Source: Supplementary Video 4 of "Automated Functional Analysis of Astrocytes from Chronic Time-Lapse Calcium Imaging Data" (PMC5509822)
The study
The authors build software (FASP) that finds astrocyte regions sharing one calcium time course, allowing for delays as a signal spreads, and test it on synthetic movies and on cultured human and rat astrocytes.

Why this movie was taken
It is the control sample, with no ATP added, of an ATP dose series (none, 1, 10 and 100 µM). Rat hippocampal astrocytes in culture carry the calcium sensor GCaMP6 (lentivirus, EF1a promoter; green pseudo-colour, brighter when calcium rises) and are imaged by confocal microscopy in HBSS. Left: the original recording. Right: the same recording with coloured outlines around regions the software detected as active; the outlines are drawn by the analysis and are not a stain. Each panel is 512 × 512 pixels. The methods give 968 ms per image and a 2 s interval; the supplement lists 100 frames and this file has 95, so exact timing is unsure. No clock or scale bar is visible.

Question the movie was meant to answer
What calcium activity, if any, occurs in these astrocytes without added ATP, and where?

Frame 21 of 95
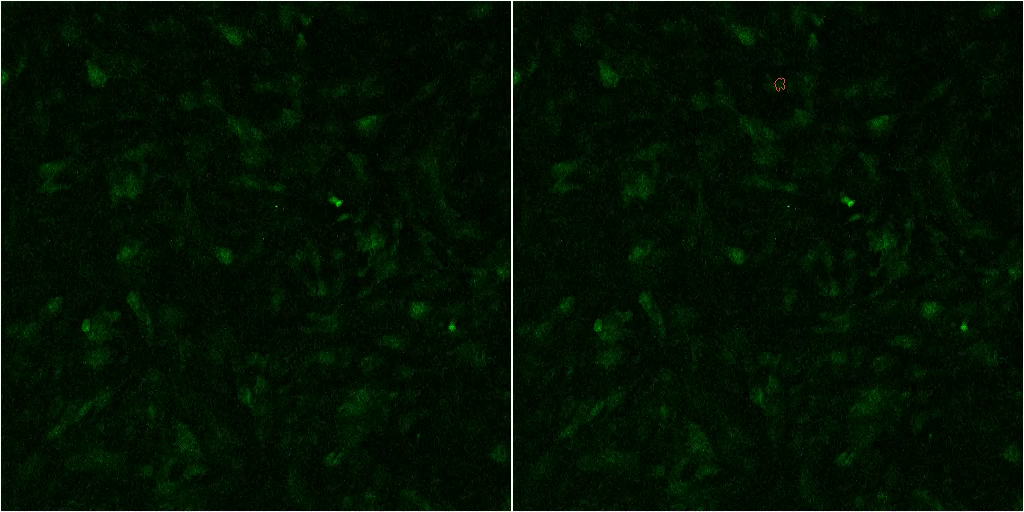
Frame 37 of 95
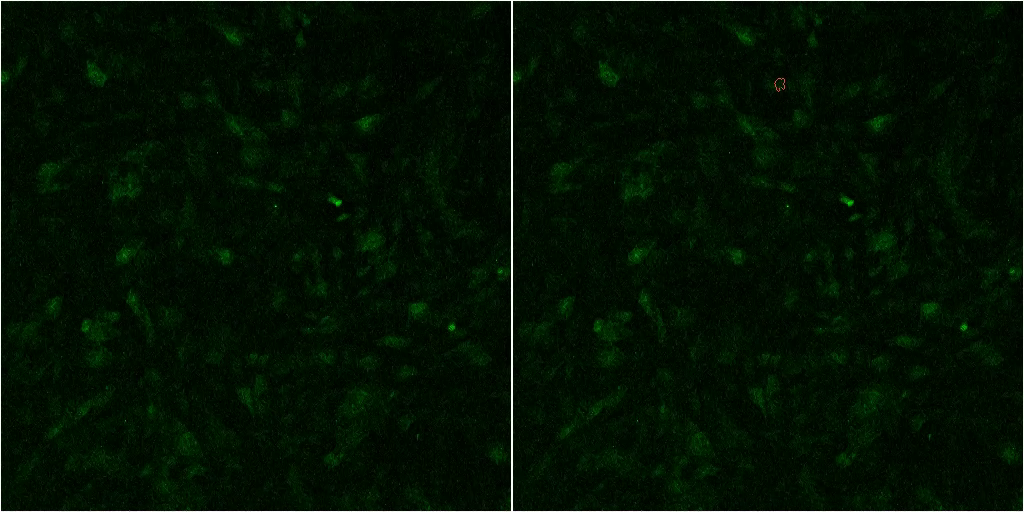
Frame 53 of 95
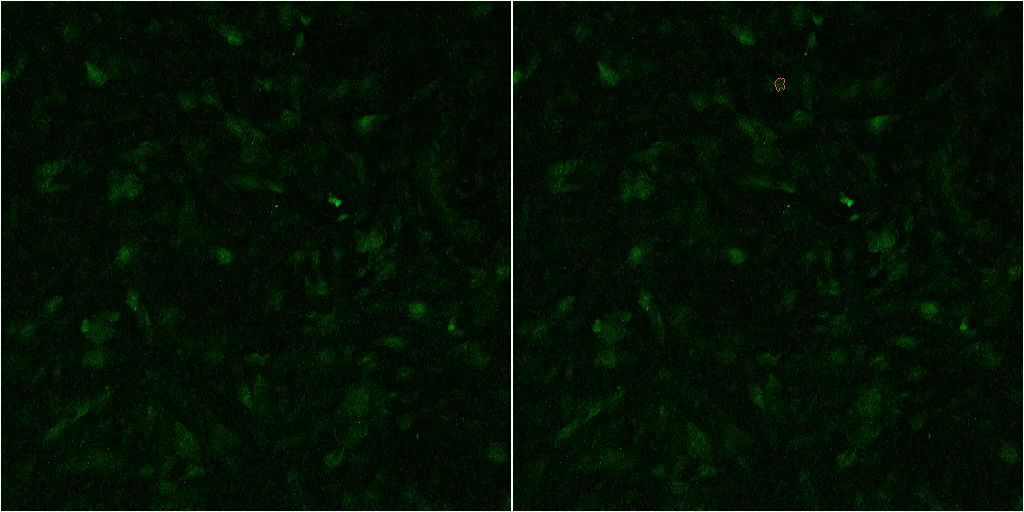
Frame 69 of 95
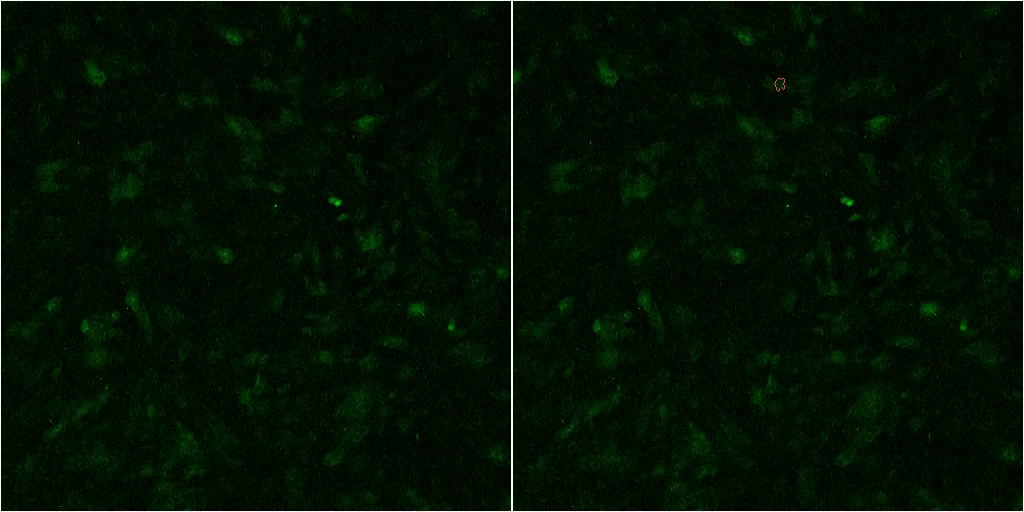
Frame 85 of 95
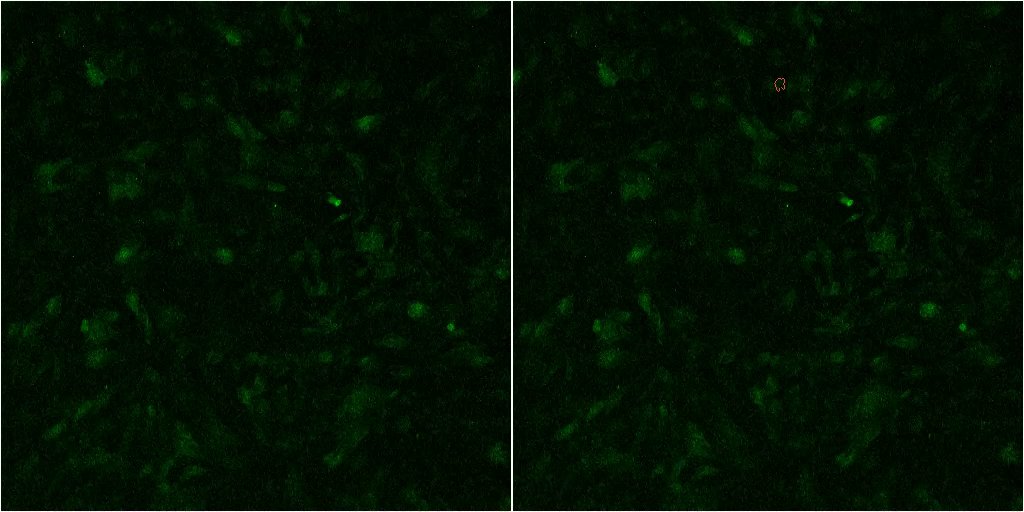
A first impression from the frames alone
Three separate calcium events cluster in one neighbourhood and overlap in time while the rest of the culture stays quiet. Seen: the small cell rose about 30% over frames 39-53, the flat-cell patch from about frame 48 and the process tip at frames 49-54, with no front crossing between them. Most other cells stayed near rest. Known: astrocytes can share triggers through released ATP, gap junctions or mechanical disturbance. Inferred: a subthreshold local cue may have tipped only the most sensitive compartments, with the small cell, which rose first, as a possible source. With only three events, coincidence is a strong alternative, and the small cell's rise is the weakest of the three.

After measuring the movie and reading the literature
Sparse calcium flashes, shared local trigger unproven
In one film of unstimulated rat astrocytes, two neighbouring spots clearly flash and a third brightens more weakly, but a similarly weak flash far away starts at the same time, so a shared local trigger cannot be told from chance.

The decisive tests of a shared trigger (long unstimulated recordings, blockers, an ATP sensor) cannot be run on this material. What can be judged is what brightens, when, and whether the grouping exceeds chance in one movie.

Without ATP the culture is nearly silent; the paper counts one active region, the outlined patch. Two of the three reported events are clear: the patch, which rose about 52% (half-rise frame 50.5), and a process tip that roughly doubled (49.3). The tip does not move, and focus and drift show no jump. The third, a small cell, rose 17-33%, half-rise 38.9 (interval 37.8-44.2). It passes two detectors but lies near the control extremes in two stricter tests.

The claim that the rest stayed quiet is doubtful. A blind search found a site about 300 pixels away rising 41%, half-rise 49.8, between the onsets of tip and patch. It is as strong, and as marginal, as the small cell: anyone who accepts one should accept the other. If real, it shows that close timing does not need closeness. If noise, that argument goes.

Is the grouping more than chance? Randomising place and time makes it rare (p 0.0005-0.005 across four event sets), which speaks against coincidence. But the test followed the observation, and two of the three compartments may touch; merging them gives p 0.025 or 0.053. Shuffling times among places gives p 0.38 and 0.13, with little power. So neither coincidence nor a local cue is excluded. I favour independent spontaneous transients because durations differ, nothing was seen between tip and patch, and the small cell led by roughly ten frames. Contact between small cell and tip is a minor rival, since they ended together. Store release, contact and trigger are all inferred.

Recurrence could not be tested: Videos 5-7 are other fields, with few frames before ATP acts.

The closest paper I opened reports spontaneous, uncorrelated, non-propagating signals in rat hippocampal astrocytes on homogeneous substrates; others describe clustered avalanches in human astrocyte cultures and a model spanning isolated transients and waves. Left over is small: beyond the one region counted in the paper, this control holds one further clear transient, the process tip, and two weaker candidates. Why the software did not outline them was not tested.

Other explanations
1. Shared subthreshold local cue (ATP, gap junction, mechanical), about 17%. For: joint p 0.0005-0.005. Against: distant site with the same onset, long lag of the small cell, unlike durations, nothing in the gap. Mechanism untested.
2. Connected unit: small cell, elongated cell and tip are one or in contact, patch coincident, about 13%. For: small cell and tip half-fall at 53.1 and 54.0; stalk +23% at frames 52-58. Against: the elongated soma shows no clear event (about +12%), the join is not resolved, and the onsets differ by 5-12 frames.
3. Field-wide trigger near frame 49, about 5%. For: three onsets at 49.3-50.5; 18 of 93 upward step peaks in frames 45-49 against about 6 per bin; most 8x8 blocks over +20% at frames 49-51 (4 each). Against: downward peaks also bunch (14, 13), weak-site traces are noisy, spread and drift are flat.
4. Small cell, distant site or both are noise, motion or compression, leaving two neighbouring events, about 5% as the whole account. For: both are near control extremes in two tests, and the small cell's outline changes. Against: detectors in checks, and smooth traces.

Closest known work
Nearest: PMC9856934 (opened, passages). Primary rat hippocampal astrocytes, spontaneous signals in confluent culture; on homogeneous substrates 'every calcium signal recorded via time-lapse is uncorrelated, without wave propagation'. Same: cell type and sparse, non-propagating activity. Differs: zirconia substrates, no subcellular cluster. Left as new: only the timing of one small group in one field, cause untested.
PMC9247335 (opened, passages): spontaneous avalanches in human hNT astrocytes, grouped by overlap of neighbours in space and time; propagating, long recordings.
PMC3706728 (opened, passages): model with uncorrelated transients at low drive and waves at higher drive, with ATP release.
PMC387267 (opened, passages): in vivo rat cortex; at baseline near and distant pairs did not differ significantly, with broad zero-lag correlation.
PMC3342170 (opened, passages): spontaneous NT2 astrocyte oscillations; gap-junction and purinergic waves.
PMC5640625 (abstract from search, passages opened): mechanically evoked waves, gap junction near, ATP far.

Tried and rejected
- Quadratic-detrended detector: missed the small cell and clipped the patch; kept only as a blind finder of the distant site.
- First global registration returned exact zeros, judged insensitive; replaced. First permutation script failed, rerun.
- Whitish tint as proof of a hot pixel or debris: a static bright spot has the same tint.
- Field-wide trigger: weak excess at frames 45-49, not backed by traces or spread.
- My first draft treated the distant site as settled and said at least three unreported transients exist. A check does not support that strength: one (the tip) is clear, two are weaker.
- Positive control: detector finds Video 5 ATP responses up to z 42.

